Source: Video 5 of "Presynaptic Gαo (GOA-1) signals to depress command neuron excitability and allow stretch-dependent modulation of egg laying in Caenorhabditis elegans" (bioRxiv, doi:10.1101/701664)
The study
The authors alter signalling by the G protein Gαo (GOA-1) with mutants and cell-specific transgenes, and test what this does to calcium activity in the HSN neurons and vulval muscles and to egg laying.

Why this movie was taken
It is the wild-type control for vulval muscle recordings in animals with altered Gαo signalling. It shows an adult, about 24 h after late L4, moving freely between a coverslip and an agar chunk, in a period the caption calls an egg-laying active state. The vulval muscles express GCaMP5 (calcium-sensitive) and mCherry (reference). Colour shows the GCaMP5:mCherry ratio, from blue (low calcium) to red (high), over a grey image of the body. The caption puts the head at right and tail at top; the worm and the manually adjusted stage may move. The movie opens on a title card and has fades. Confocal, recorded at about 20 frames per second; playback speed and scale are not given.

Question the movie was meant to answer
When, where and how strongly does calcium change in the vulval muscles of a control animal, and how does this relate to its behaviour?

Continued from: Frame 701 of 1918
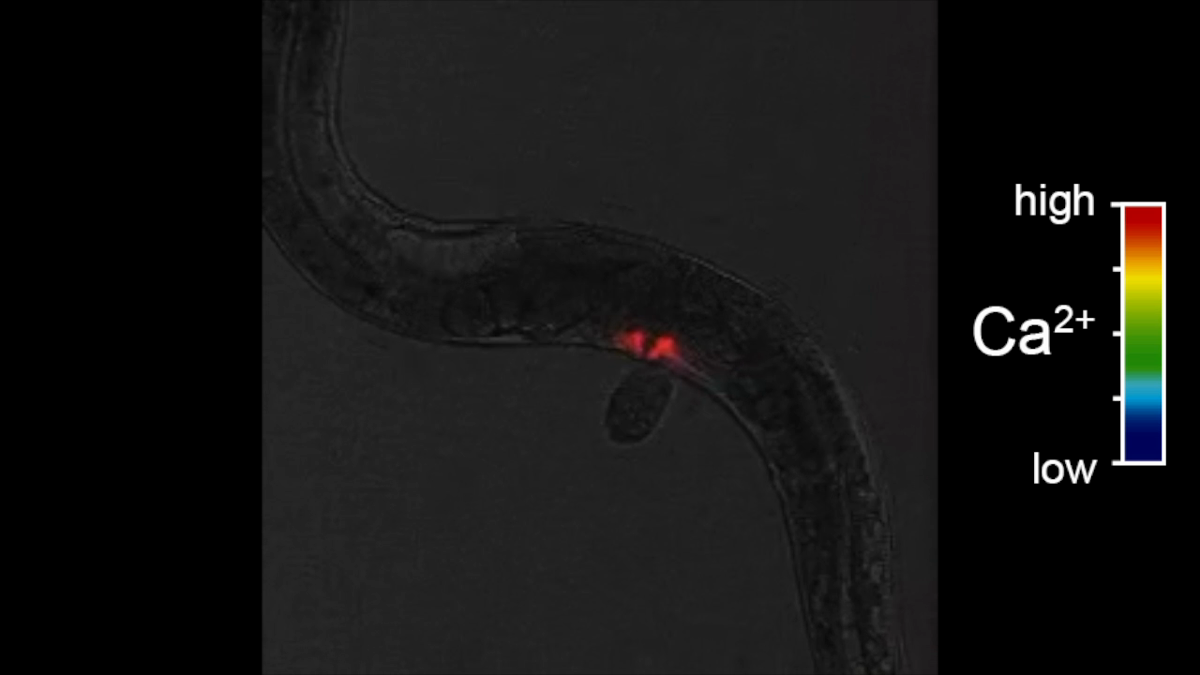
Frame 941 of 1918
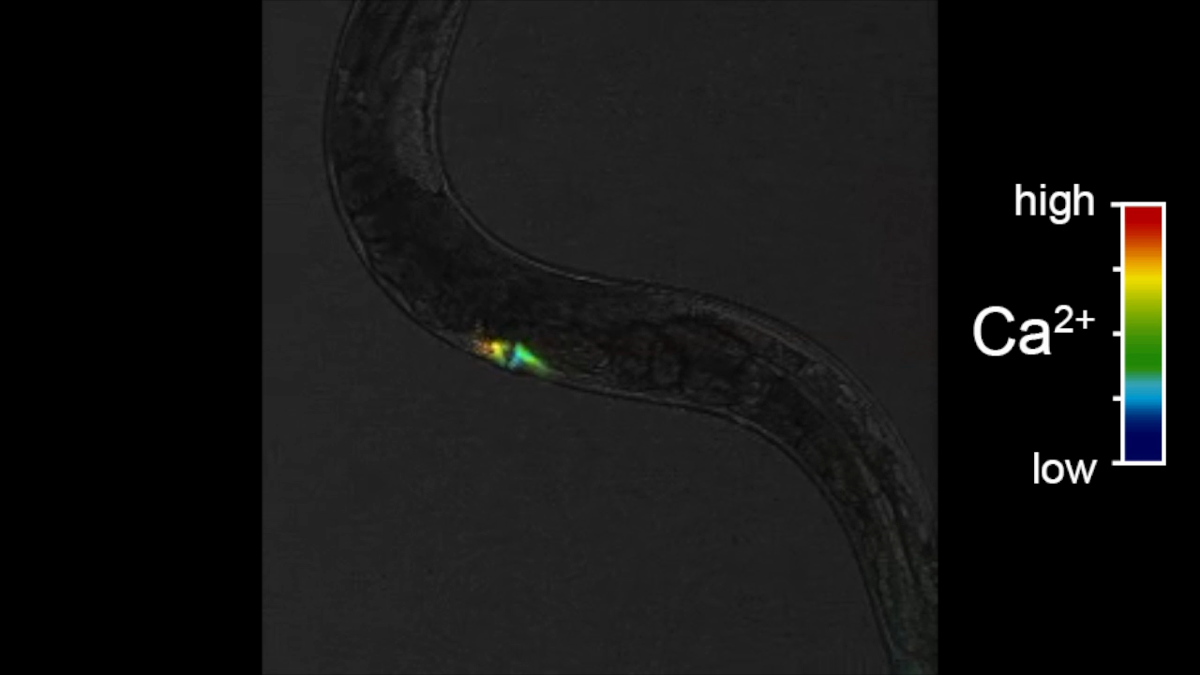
The vulval muscles relax after the second laying, then make a one-sided transient and pass through a whole ventral bend without laying again. As the worm crawls on from the egg, both groups leave the top of the scale together, and then they diverge. The anterior climbs back to the top and stays there as the next ventral bend approaches, while the posterior sinks to mid-range, reversing the earlier asymmetry. The slit does not widen. Once the bend encloses the vulva, the anterior falls too, and both reach the low-middle range as that bend moves tailward.

Maximal calcium on one side of the slit is therefore not enough, and neither is the bend that accompanied both layings. In other work the anterior and posterior muscles have no direct connection and are thought to be synchronised by the HSN synapses they share (PMC6363226), so HSN drive may have weakened; egg-like outlines persist in the uterus. Egg passage also activates uv1 cells, which inhibit HSN (PMC5142809), but neither is recorded here.

Finally, calcium rises again mainly in the anterior muscles, on the outer side of a bend. This resembles a local twitch, possibly the start of another shared transient.

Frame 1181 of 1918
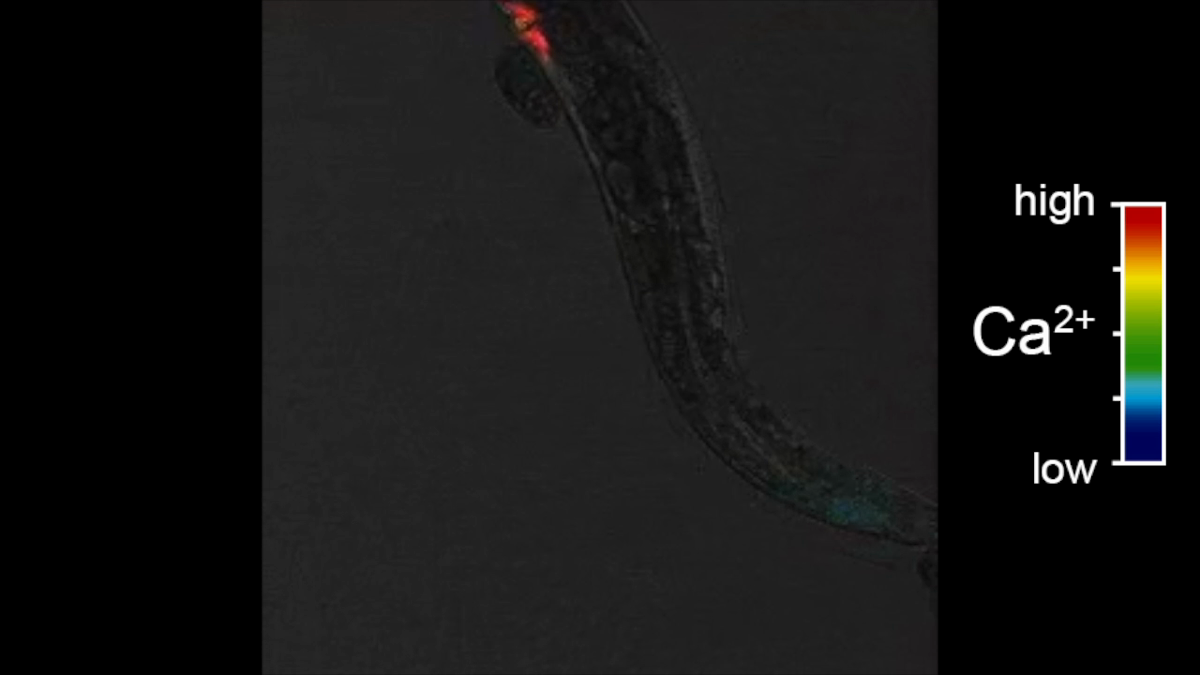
The vulval muscles peak twice without effect, relax, and then contract long enough to lay a third egg. As the worm backs up, the anterior group reaches the top of the scale first and the posterior briefly almost joins it. Both relax to mid-range or slightly above while the worm edges forward, then rise again, nearly equal but just short of the top, as renewed backing carries the vulva into the ventral bend behind it. The slit stays narrow through both peaks, no egg emerges, and calcium falls to the low-middle once the vulva has passed that bend.

As forward crawling resumes, both groups climb together to the top and hold there while the vulva lies on a nearly straight stretch, so a deep ventral bend is not required. After some 20 frames the groups pull apart to about 1.5 times their spacing, and an egg lies directly outside the vulva. The previous egg is still visible beside the tail, so this is a new laying and not contact with an old egg. Persistent HSN excitation or uterine stretch probably keeps the muscles responsive; sustained, synchronous, near-maximal recruitment again accompanies release. Reversal motor input might be less effective, but two failures in one animal cannot show that.

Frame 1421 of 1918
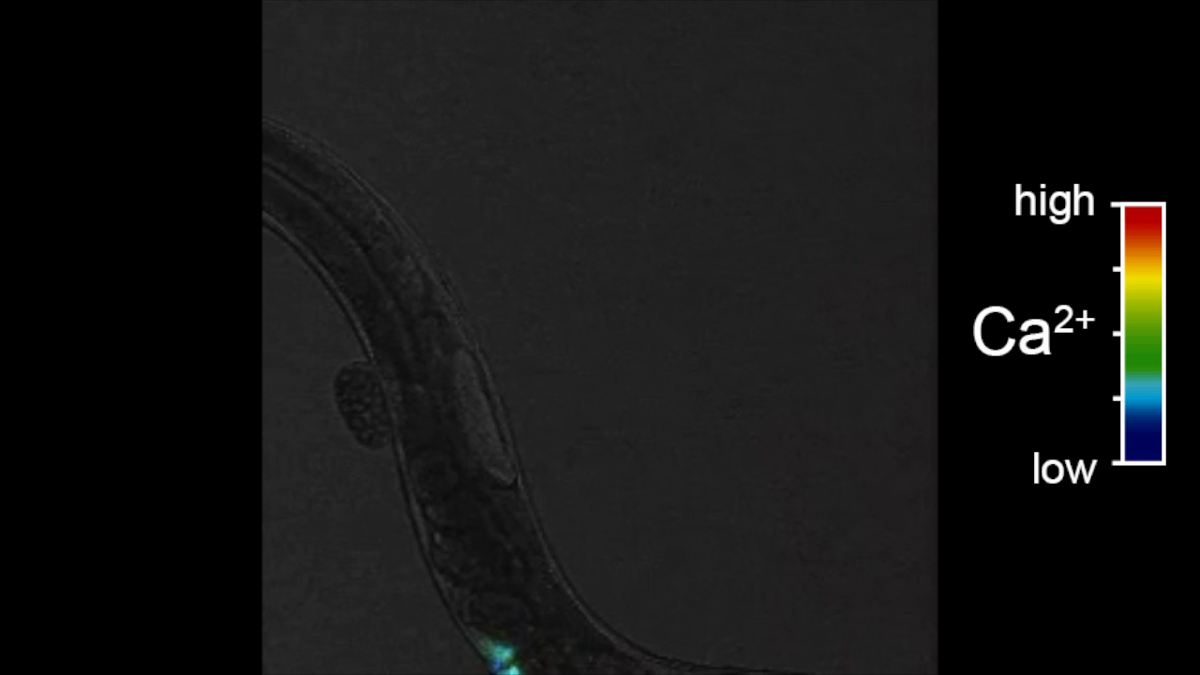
The vulval muscles relax after the third laying, and neither renewed forward crawling nor the reversal that follows re-excites them strongly. Calcium drops quickly from the top of the scale to the upper-middle range, with the posterior group slightly higher. It then declines more slowly to low-middle, although the vulva lies inside a ventral bend early in the fall.

The worm leaves the egg behind, confirming it as released, then backs up until the vulva passes it again; this contact at modest calcium is no fourth laying. During backing the anterior group stays slightly higher through another ventral bend, and both end near the same level.

The earlier reversal came with a strong transient and this one does not, so movement-linked input probably depends on how excitable the muscles are. Egg outlines remain in the uterus, so an empty uterus cannot explain the quiet. HSN drive or stretch feedback may have waned, perhaps through uv1 inhibition or Gαo signalling, but none is recorded, and this may be only a pause.

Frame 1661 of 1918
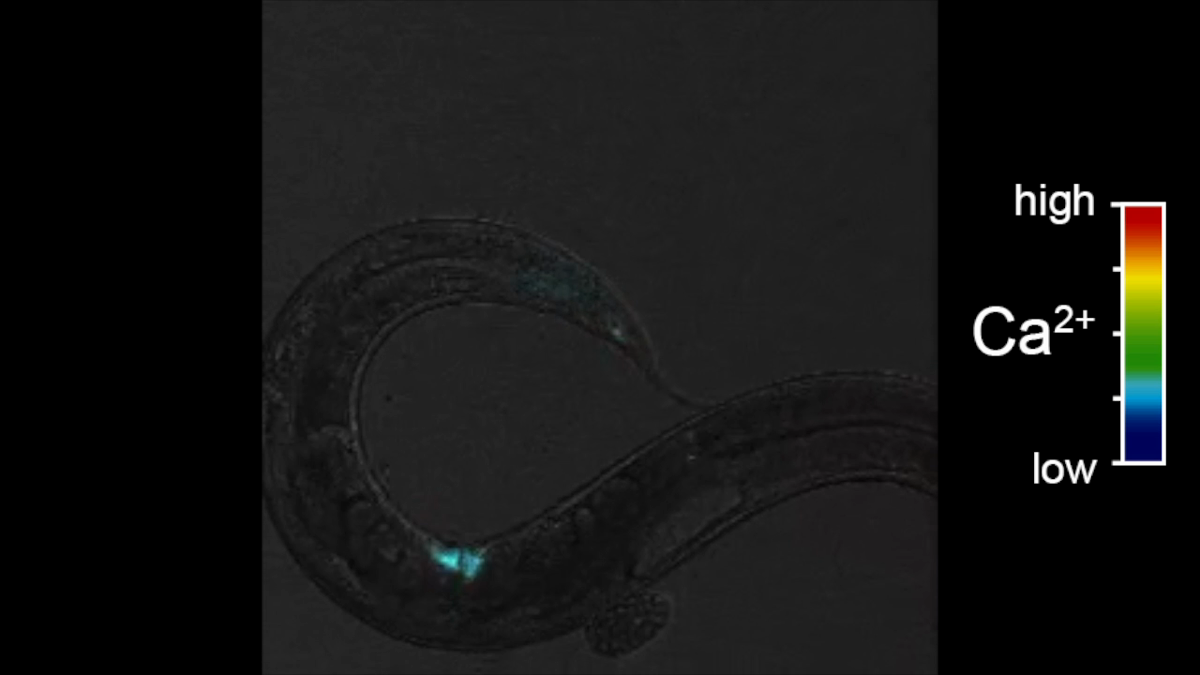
The vulval muscles break their quiet with another twitch, this one almost confined to the posterior group, and then relax without laying. The reversal gives way to forward crawling, and the posterior muscles begin to brighten just as the vulva slips out of view. When it returns, the head has curled ventrally to meet the rear body in a second omega-like loop, and the posterior group is near the top of the scale while the anterior is barely above rest. The posterior then declines to low-middle while the vulva stays inside the loop, and the anterior sinks back the little it had risen.

This repeats the first omega turn's posterior bias in a more one-sided form, suggesting that forming a deep ventral bend excites the posterior muscles more, but that holding the bend does not sustain calcium. Missing anterior recruitment probably explains the failure to release an egg, since the slit stays narrow in the frames that show it and eggs still appear to fill the uterus; a briefly stronger anterior signal could have been missed while the vulva was hidden. The egg now touching the worm lies on its dorsal side, away from the vulva, so it is not a new laying.

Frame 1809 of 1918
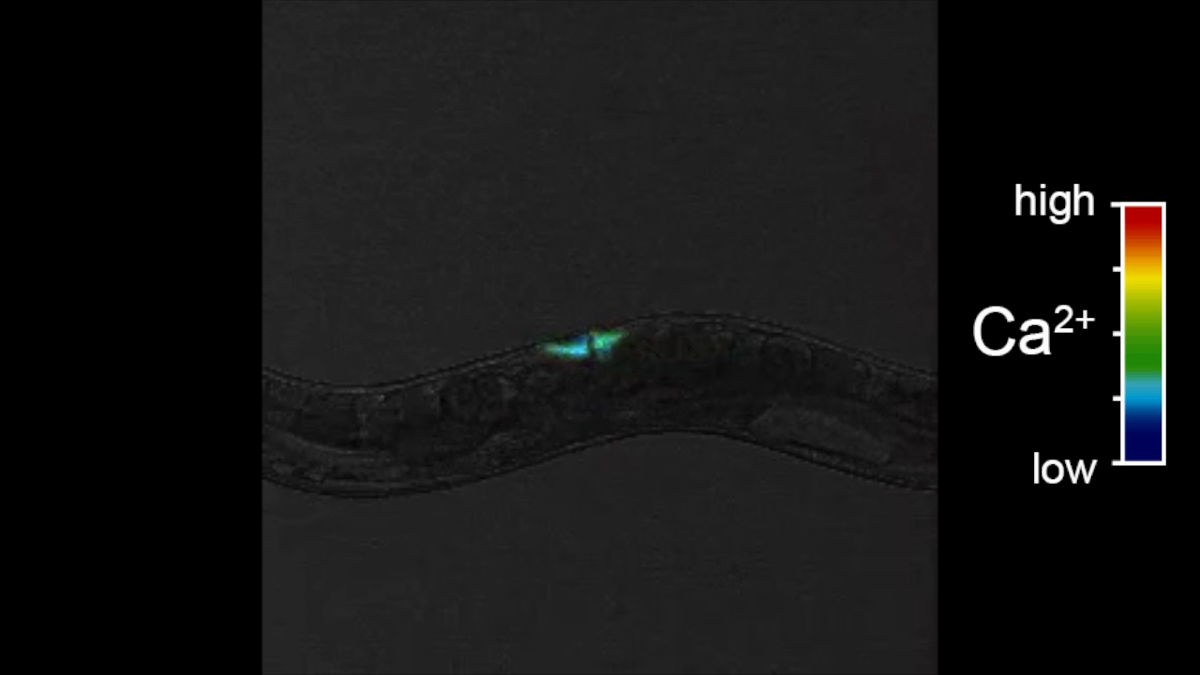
The vulval muscles make a brief twitch, this time almost confined to the anterior group, and lay no egg. As the worm crawls forward out of its loop, both groups stay low-middle while the vulva crosses the outer side of a bend. As the next ventral bend approaches, both rise very slightly, and then the anterior group alone jumps, its ventral tip reaching the top of the scale, and stays high while the vulva passes from the bend's tailward edge into it. The posterior group hardly leaves its resting level. The anterior falls back while the vulva is still in the bend.

This timing again fits motor input arriving as a ventral bend forms, and the reversed bias suggests that either group can be driven largely on its own. The last twitch lacked the anterior muscles and this one lacks the posterior, and the slit opens in neither, so release probably needs both groups. Egg outlines remain in the uterus, so eggs appear available. HSN excitation may now be too weak to turn rhythmic input into a shared contraction, but HSN is not recorded.

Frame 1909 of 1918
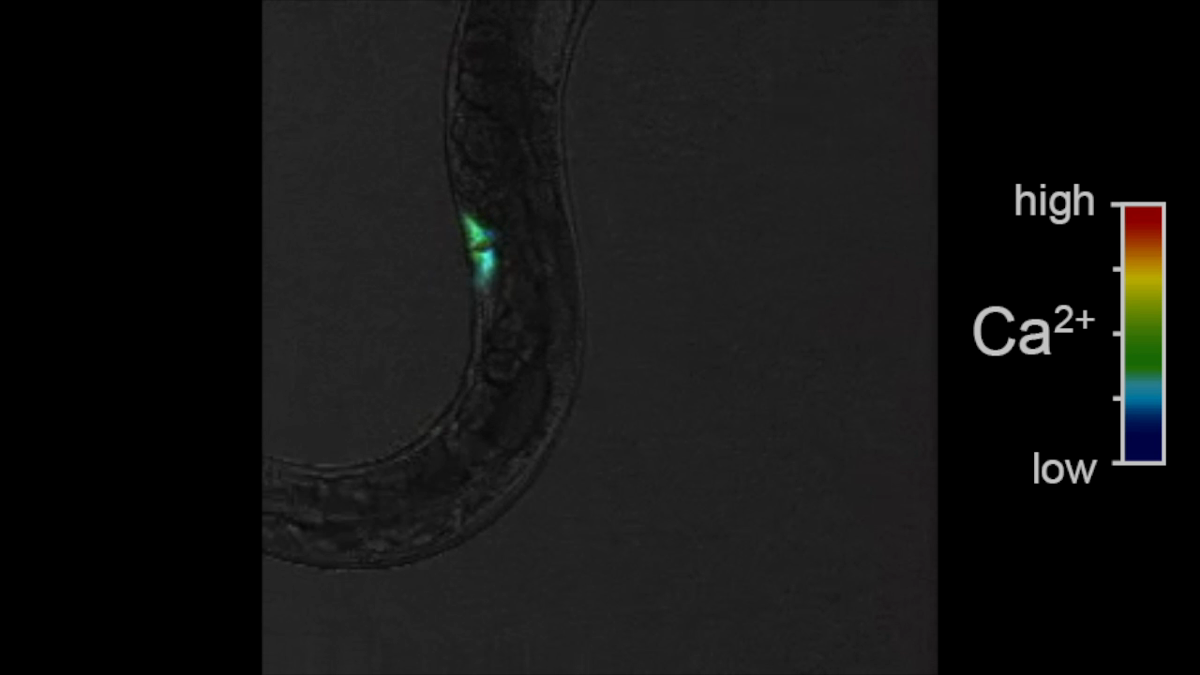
The vulval muscles make one more transient as the next ventral bend arrives, then relax without laying an egg. Both groups start low-middle on the outer side of a bend. The anterior rises first and the posterior follows within a few frames, until both reach a similar upper-middle level overall, with only their ventral tips at the top of the scale. The posterior falls sooner and the anterior lasts longer. Calcium already falls while the vulva is inside the bend, and both groups are near low-middle once it has passed tailward. The fall precedes the closing fade.

This repeats the last twitch's timing and anterior lead, but with real posterior recruitment, and the slit still does not widen. So activity in both groups is not enough; release probably needs both near maximum throughout and sustained, as during the layings. Ventral-tip activity is typical of vm1 twitches in other work (PMC5142809). Egg outlines remain in the uterus.

Overall, this control animal lays three eggs amid many unsuccessful twitches. Bend-timed motor input probably triggers the transients, while excitability, perhaps set by HSN under Gαo restraint, may decide whether they spread. One recording without HSN signals cannot test that or show that the active state has ended.

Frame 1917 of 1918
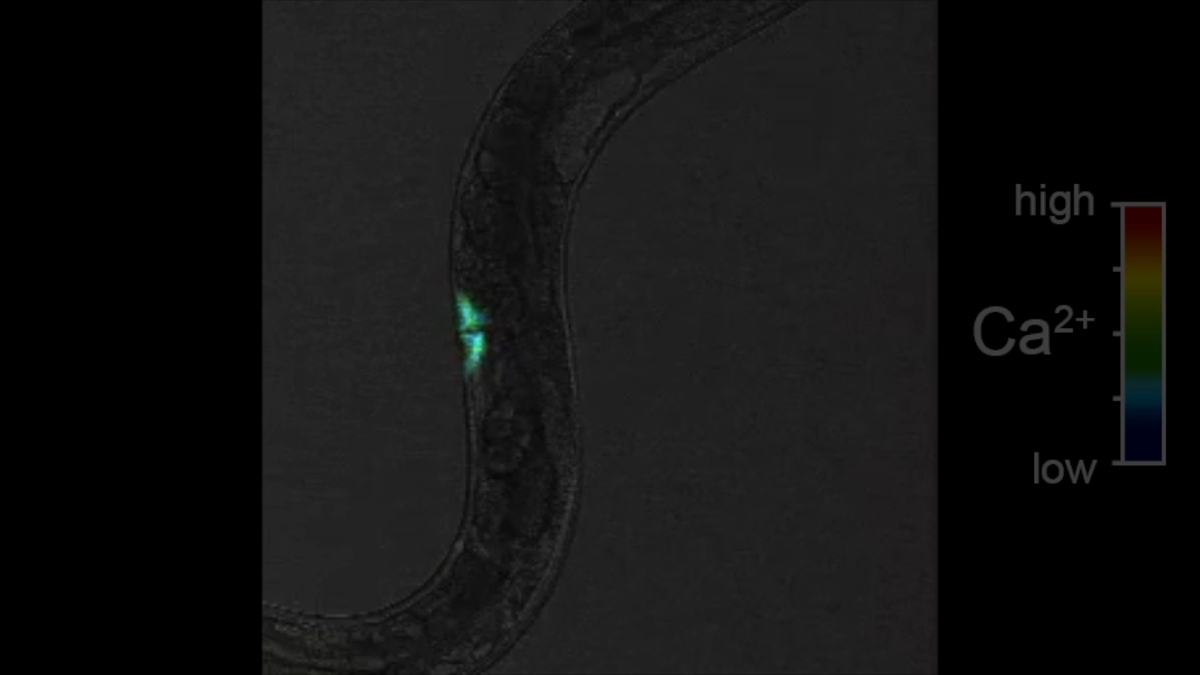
The vulval muscles settle back to low calcium and lay no egg before the recording ends. The anterior group's slight remaining excess fades, so both groups finish at a similar low-middle ratio. Only the scale is fading out while the body keeps its brightness, so this small decline is not produced by the fade.

The worm keeps crawling forward. The ventral bend that came with the last twitch moves farther tailward, and the vulva approaches the outer side of the following bend. Low calcium in this phase matches the intervals before the last two twitches and fits motor input waning between ventral bends while the muscles clear calcium, although the neurons are not recorded.

Egg outlines remain on both sides of the vulva, so relaxation is not due to an empty uterus. The recording stops before another ventral bend arrives, so low calcium here could be a trough between twitches rather than the end of the active state.

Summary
The vulval muscles open the vulva when enough calcium enters them. In other work, HSN neurons make them excitable, and motor input in phase with body bends helps trigger their transients. The animal appears by frame 121, beside an egg probably laid earlier. Vulval calcium settles low and the worm backs up (by 201), then calcium rises to about mid-scale in both muscle groups during an omega-like turn (about 230–280) without laying. Two strong, shared, sustained transients follow; in each the anterior and posterior groups pull visibly apart and an egg appears (by 577 and 697). The anterior group then peaks alone (about 800–825) without laying. Two shared peaks around a reversal fail (about 1001 and 1061), but a sustained one as forward crawling resumes opens the slit and releases a third egg (by 1161). Calcium is low-middle by 1421, despite another reversal. Later transients are posterior-only (seen from 1473), anterior-only (about 1740–1765), then shared but brief (about 1849); none releases an egg. The muscles end near low-middle calcium (1917) with eggs apparently still in the uterus. Playback speed is unknown, so frame numbers cannot be turned into reliable durations.

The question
The movie answers it partly. Calcium changes repeatedly in the anterior and posterior muscle groups, from low-middle to the top of the scale. Weaker, one-sided or brief transients produce no egg. Three eggs come only when both groups are at the top together; the groups then separate to about 1.5 to 2 times their former spacing within some 16 to 20 frames and close as the egg leaves. No other transient widens the slit in view, including the two strong ones near 1001 and 1061. Transients often rise as a ventral bend reaches the vulva, but bends also pass without laying, and the third laying occurs on a nearly straight stretch. The scale has no numbers and may saturate, vm1 and vm2 are not separated, and neurons are not recorded. One control cannot show what Gαo does.

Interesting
1. The dominant muscle group changes: posterior during both omega-like turns, anterior after the second laying and in the late twitches. Either group can be near the top alone, without opening the vulva. In other work the two sides are thought to be synchronised by shared HSN synapses (PMC6363226). I am sure of the asymmetry, less sure of its cause. Quantify each group across animals, then activate or silence them separately with light.

2. Calcium tends to rise as a ventral bend arrives and fall while the bend remains. Motor or stretch input may be phasic, responding to bend formation; phasing with body bends is established in other recordings (PMC5142809). Confidence is moderate here, since a few bends were sampled and exceptions occurred. Correlate curvature with calcium, image motor neurons together with the muscles, and repeat in immobilised worms.

3. Opening is a distinct step that follows sustained, shared calcium: it starts at once in the first laying but only after some 20 frames at the top in the next two, and brief shared peaks never reach it. Waning HSN drive, uv1 feedback, local stretch or egg position could limit it, since eggs apparently remain when laying stops. The failures are clear; the cause is a guess. Record HSN, uv1 and muscle calcium while tracking slit width and egg position, and silence uv1 after a laying.

